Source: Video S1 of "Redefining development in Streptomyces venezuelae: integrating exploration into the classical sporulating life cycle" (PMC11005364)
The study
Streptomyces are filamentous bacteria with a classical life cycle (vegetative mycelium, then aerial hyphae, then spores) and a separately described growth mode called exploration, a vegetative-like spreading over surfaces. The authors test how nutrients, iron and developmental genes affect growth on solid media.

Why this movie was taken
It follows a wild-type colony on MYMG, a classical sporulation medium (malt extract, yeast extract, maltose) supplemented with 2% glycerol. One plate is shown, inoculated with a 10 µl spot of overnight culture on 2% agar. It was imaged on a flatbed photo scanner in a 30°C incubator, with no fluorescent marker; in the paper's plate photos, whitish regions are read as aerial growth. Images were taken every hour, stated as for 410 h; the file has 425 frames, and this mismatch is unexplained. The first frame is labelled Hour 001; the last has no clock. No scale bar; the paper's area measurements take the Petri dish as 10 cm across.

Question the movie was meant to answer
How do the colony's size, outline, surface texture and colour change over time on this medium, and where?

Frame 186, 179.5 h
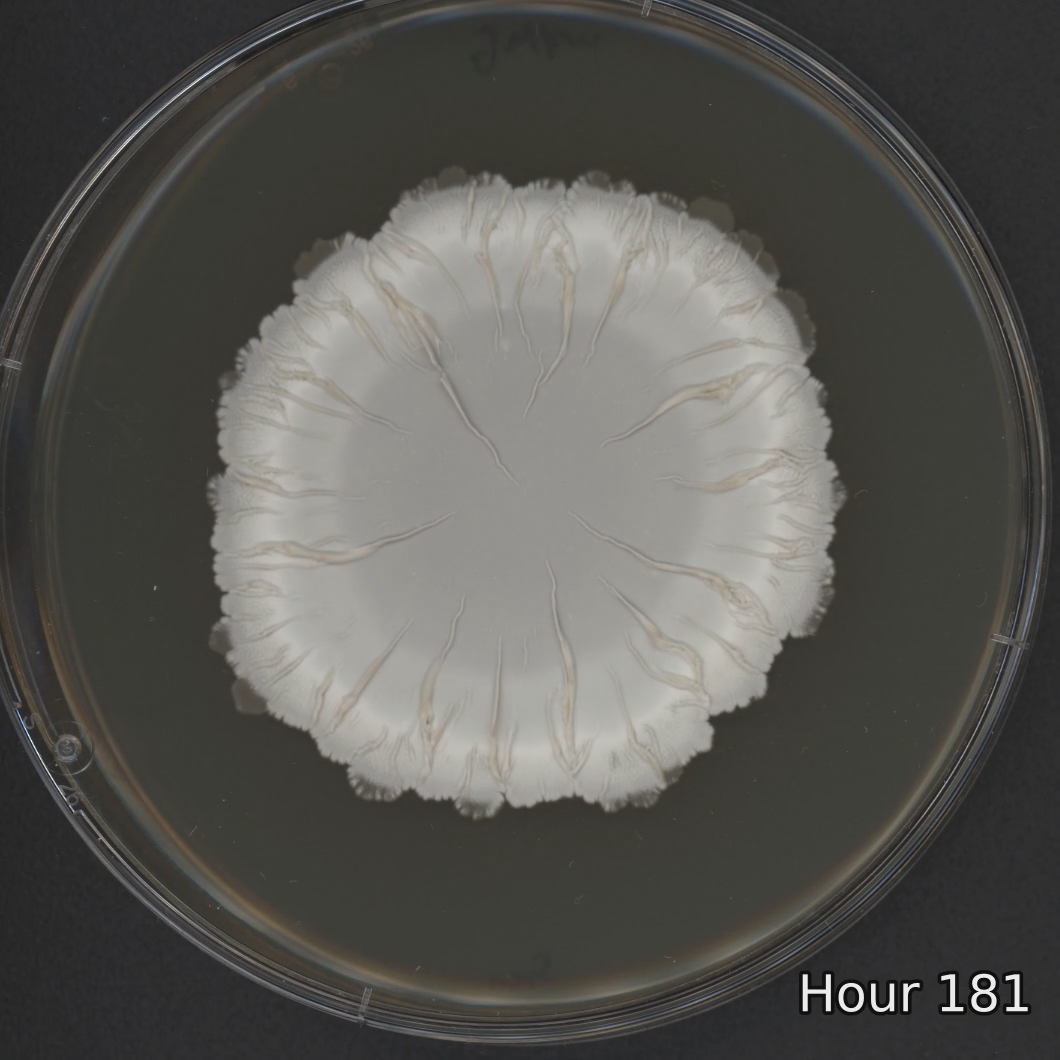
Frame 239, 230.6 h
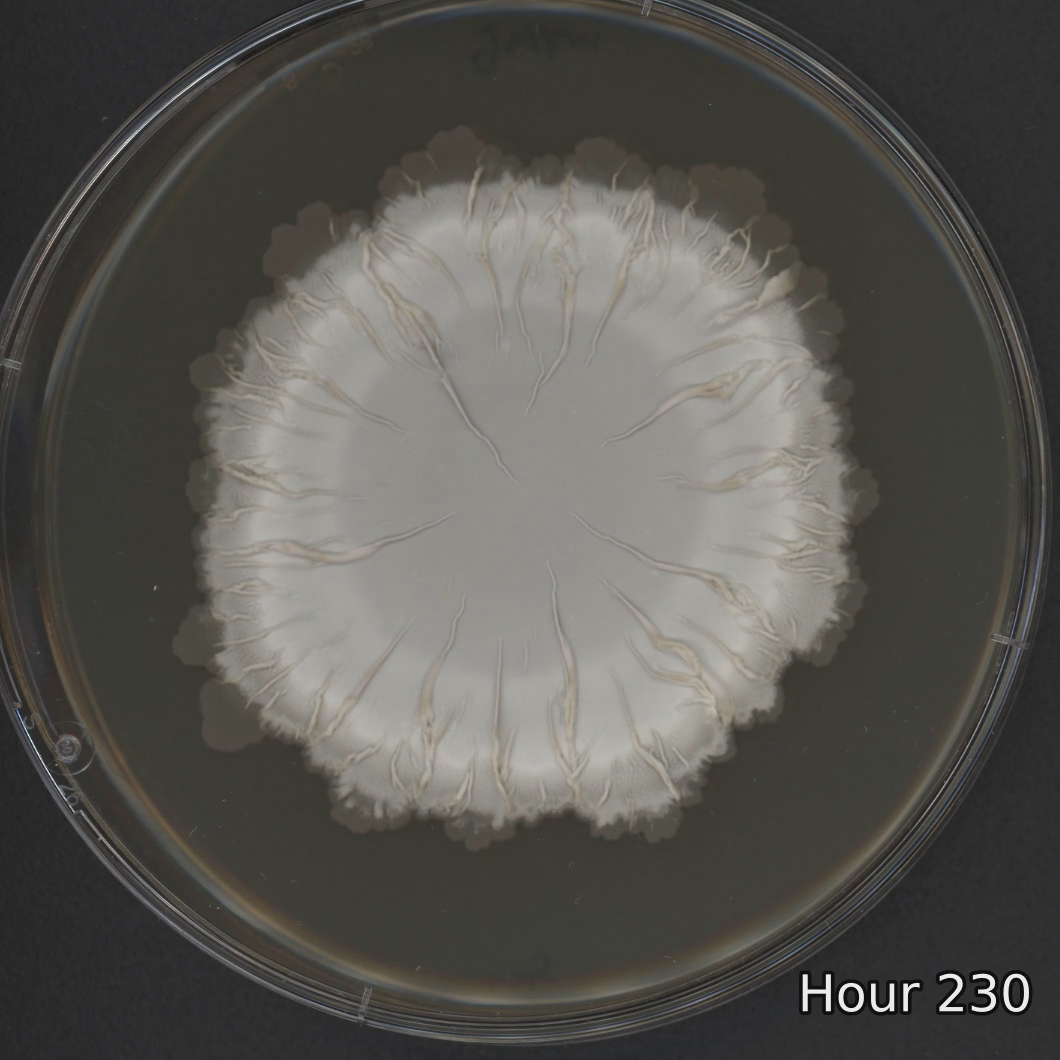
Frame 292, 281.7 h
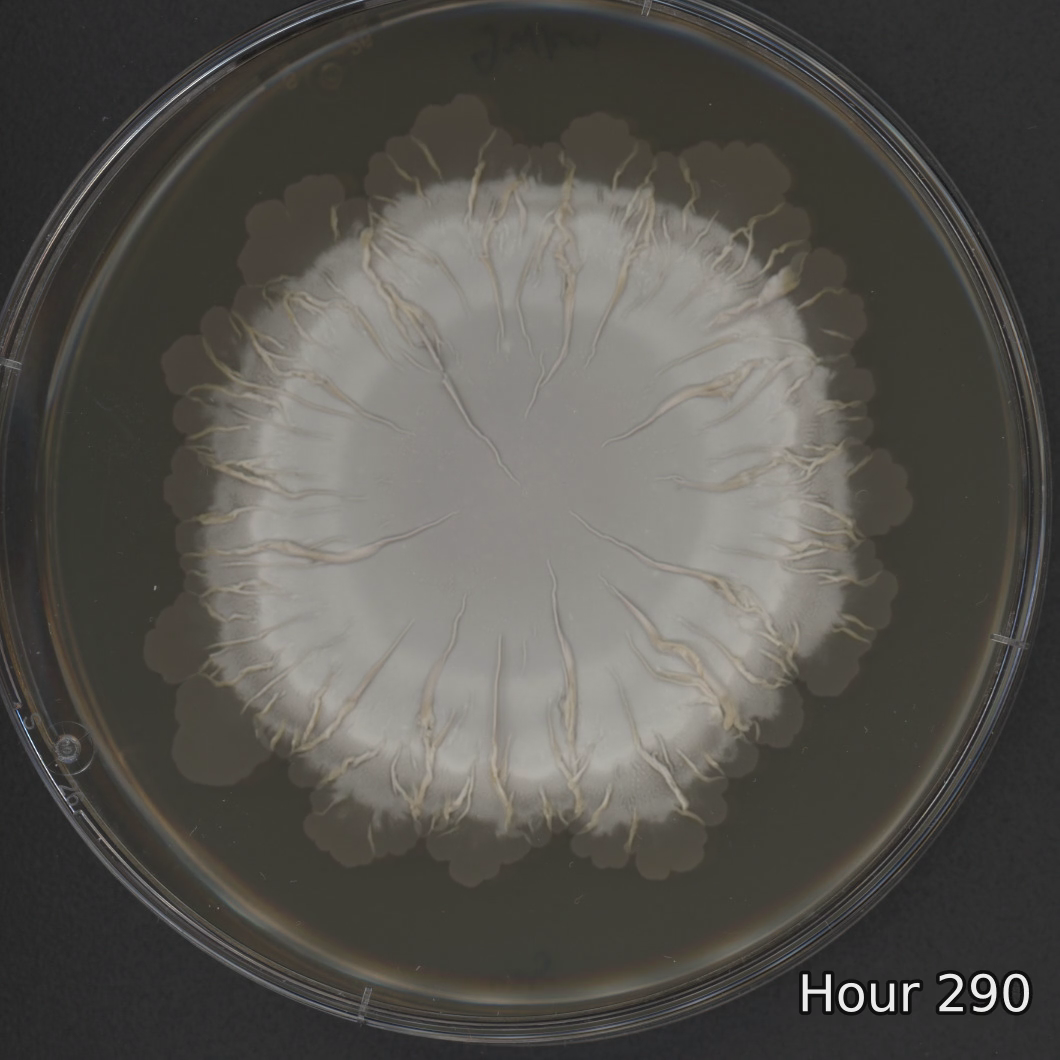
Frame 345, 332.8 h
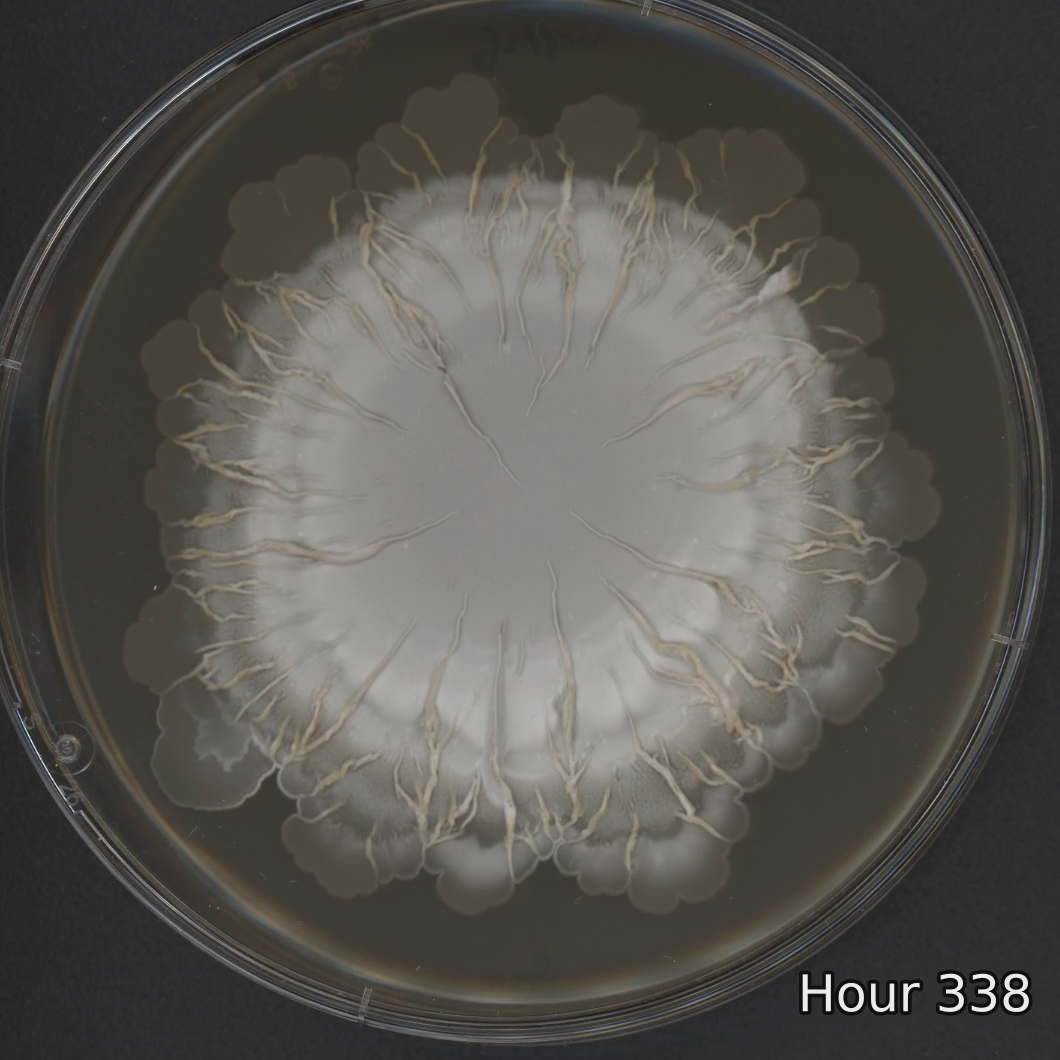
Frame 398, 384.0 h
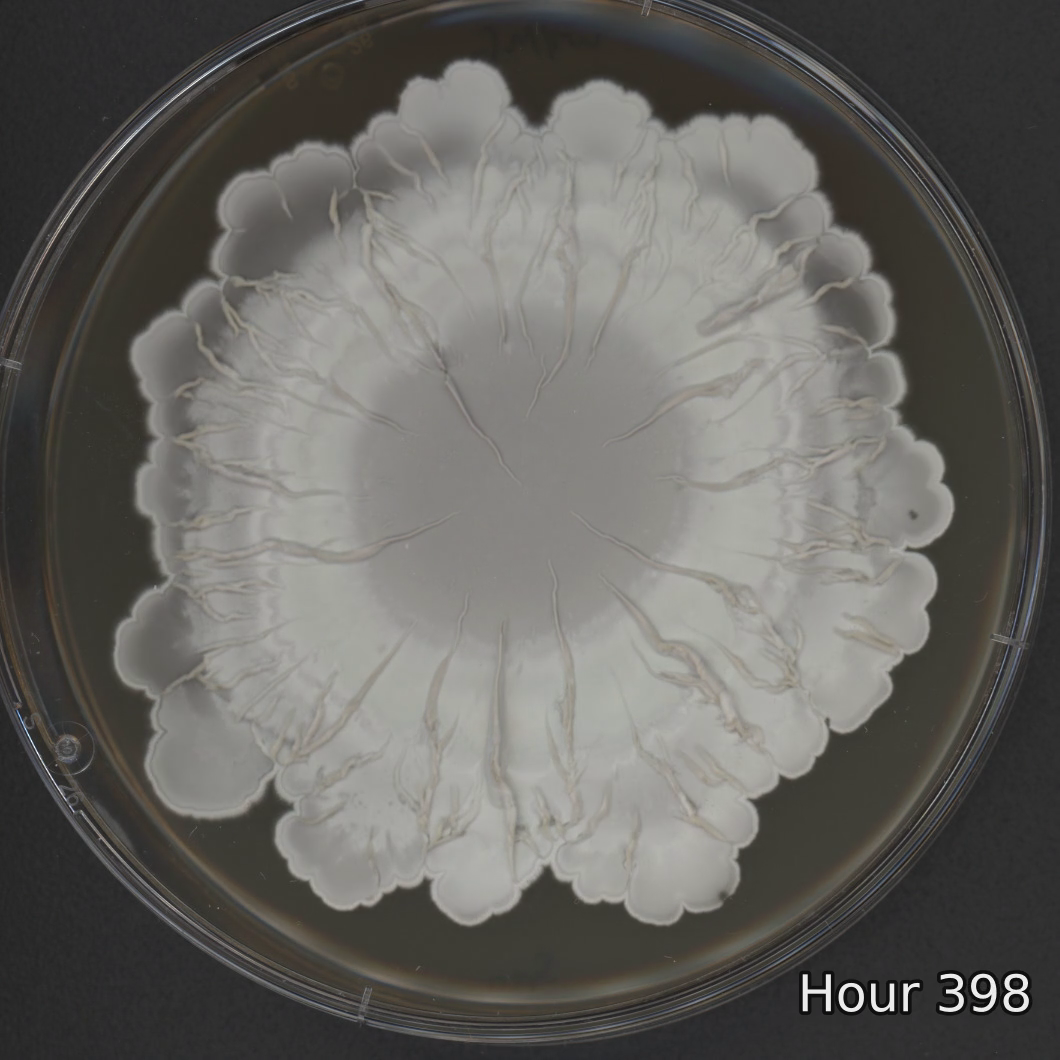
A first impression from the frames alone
Spreading and aerial development coexist in one wild-type colony: aerial front stalls while bare lobes keep advancing for over 100 h. Seen: the white front nearly catches the edge by about Hour 186, then stalls at about Hour 200. Bare, thin, rounded lobes keep advancing at a measured 0.05-0.08 mm/h and form a scalloped skirt, while the interior stays white and grey. Known: exploration is usually described as an alternative to the classical cycle; the notes cite about 0.09 mm/h for explorer cells. Inference: an already differentiated colony can release an exploration-like phase on a glycerol sporulation medium. The edge did not accelerate, so the new event is uncoupling of aerial growth from spread, not a burst of motility.

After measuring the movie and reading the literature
White growth pauses while bare lobes spread
In one bacterial colony on glycerol medium, the white zone of aerial growth almost stopped widening for about 70 hours or more while the bare edge kept creeping outward as lobes, a timing detail of the paper's own main finding that spreading and sporulation can happen together.

What cannot be tested here comes first: there is no second S. venezuelae time-lapse, no no-glycerol time-lapse of this species, and no look inside the lobes. Everything below about the stall is one colony.

A Streptomyces colony spreads as flat vegetative mycelium and raises white aerial hyphae behind its edge. In this movie the two separate. White appears at about frame 72, outpaces the edge and comes within about 0.7 mm of it at frame 189. It then nearly stops. Over frames 216-288 the edge advances in 36 of 36 sectors, while white moves under 0.01 mm/h in 34 of 36, or 25 of 36 at the most permissive threshold. The bare margin grows from 0.96 mm at frame 204 to 5.96 mm at 312. The plate does not drift. The first reader's 0.05-0.08 mm/h is about right: mean 0.05, tips 0.07.

Three results limit the reading. A bare rim exists at all times, some lobes are already bare at frames 170-186, and spread was fastest before any white appeared, so "release" of a new phase does not fit, although "uncoupling" does. The stall ends between frames 324 and 381, lower side first, and the edge then slows to about 0.02-0.04 mm/h, so spread and aerial growth are not fully independent, and a plate gradient could set the timing. Finally, in the paper's Fig 1A plate the white region seems, by eye, to extend between days 9 and 12, when this colony is stalled.

In the S. lividans movie, lobes outrun a white core on glycerol medium and are absent without it, one plate each. That repeats coexistence, not the stall.

The source paper is built on coexistence: its abstract states it, its Results cite this movie for it, and Fig 1A shows it. It also answers several of the first reader's checks: medium pH stays neutral, glycerol catabolism is needed, and four of four mutants blocked in development still explore, while two early-developing ones do not. Its RNA came from whole-colony samples at 2-7 days, before the stall. Jones 2017 had already described explorers emerging from sporulating cells beside yeast.

Left as new is a kinetic detail: near catch-up, a stall of about 51-117 h depending on threshold (72 h at the middle one), and late whitening. I found it in none of the text or six figures; the supplementary figure images could not be displayed. Its cause, and whether lobe cells are true explorers, remain untested.

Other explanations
1) Ordinary vegetative margin with no special programme (about 40% as a description of the lobe cells; compatible with the above). For: rim present at all times; plateau speed about half the explorer rate of 1.5 um/min. Against: glycerol dependence (Fig 1A-C; S. lividans 0.086 versus 0.027 mm/h), sigE dependence.
2) Stall is plate-specific (drying, nutrient or temperature gradient on the scanner; about 60% as proximate cause, untested). For: resumption starts on the lower side (frames 324-345) and reaches the upper side at 360-381, as a plate-scale gradient would give. In Fig 1A the white region seems to extend outward between day 9 and day 12, the very interval of this stall (by eye), and wild-type plates at day 7 range from nearly covered to broadly bare.
3) Brightness or wetting artefact (about 15%). For: the outer white ring dims from 136.5 to 115 (frames 200-360) and the centre dims too; at >80 white creeps at up to 0.016 mm/h. Against: even there the edge exceeds three times white speed in 35 of 36 sectors; corner background is steady at 42.1.
4) Bald mutant sectors (about 5%). Against: lobes form in all 36 sectors and later whiten.

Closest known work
PMC11005364 (source, opened) is the nearest: same colony and same coexistence, with glycerol, siderophore, sigE and bld/whi tests. Left as new: only the time course of the white front in this one colony.
PMC5207766 (Jones 2017, opened by passages): explorer cells emerge from a mass of sporulating cells beside yeast; about 1.5 um/min (0.09 mm/h). Same: both populations in one colony. Differs: yeast-triggered, faster, no aerial front timed in the passages read.
PMC1249576 (Manteca 2005, opened by passages): growth phases separated by temporary arrests in surface cultures. Differs: biomass in S. antibioticus plates over 96 h, not a radial aerial front.
PMC6428758 (BldC, opened by passages): repression sustains vegetative growth before sporulation; a mechanism class only.
PMC12175524 (search summary only, not opened): wave-like sporulation induced by lydicamycins in Kitasatospora; different trigger.

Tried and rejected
Withdrawn from my first draft: "resumption at unchanged edge speed". Edge speed falls to 0.041 mm/h at frames 315-339, 0.025 at 348-372 and 0.019 at 360-390 while white accelerates to 0.15. The outer trace jumps 8 px between frames 345 and 348, taken as a segmentation step, so no fit crosses it.
Rejected: drift or duplicate frames as cause; a single threshold as cause, although the stall weakens at >80.
Not claimed: that sectors left bare become the fastest lobes (Spearman 0.48 with gap at frame 174, 0.45 at 186, 0.27 at 198, 0.24 with p=0.15 at 204; initial radius correlates at 0.56-0.59).
Not used: the first kymograph (wrong centre) and S. lividans MYMG areas late in the movie, where segmentation fails. S. lividans hours are scaled from frame number.

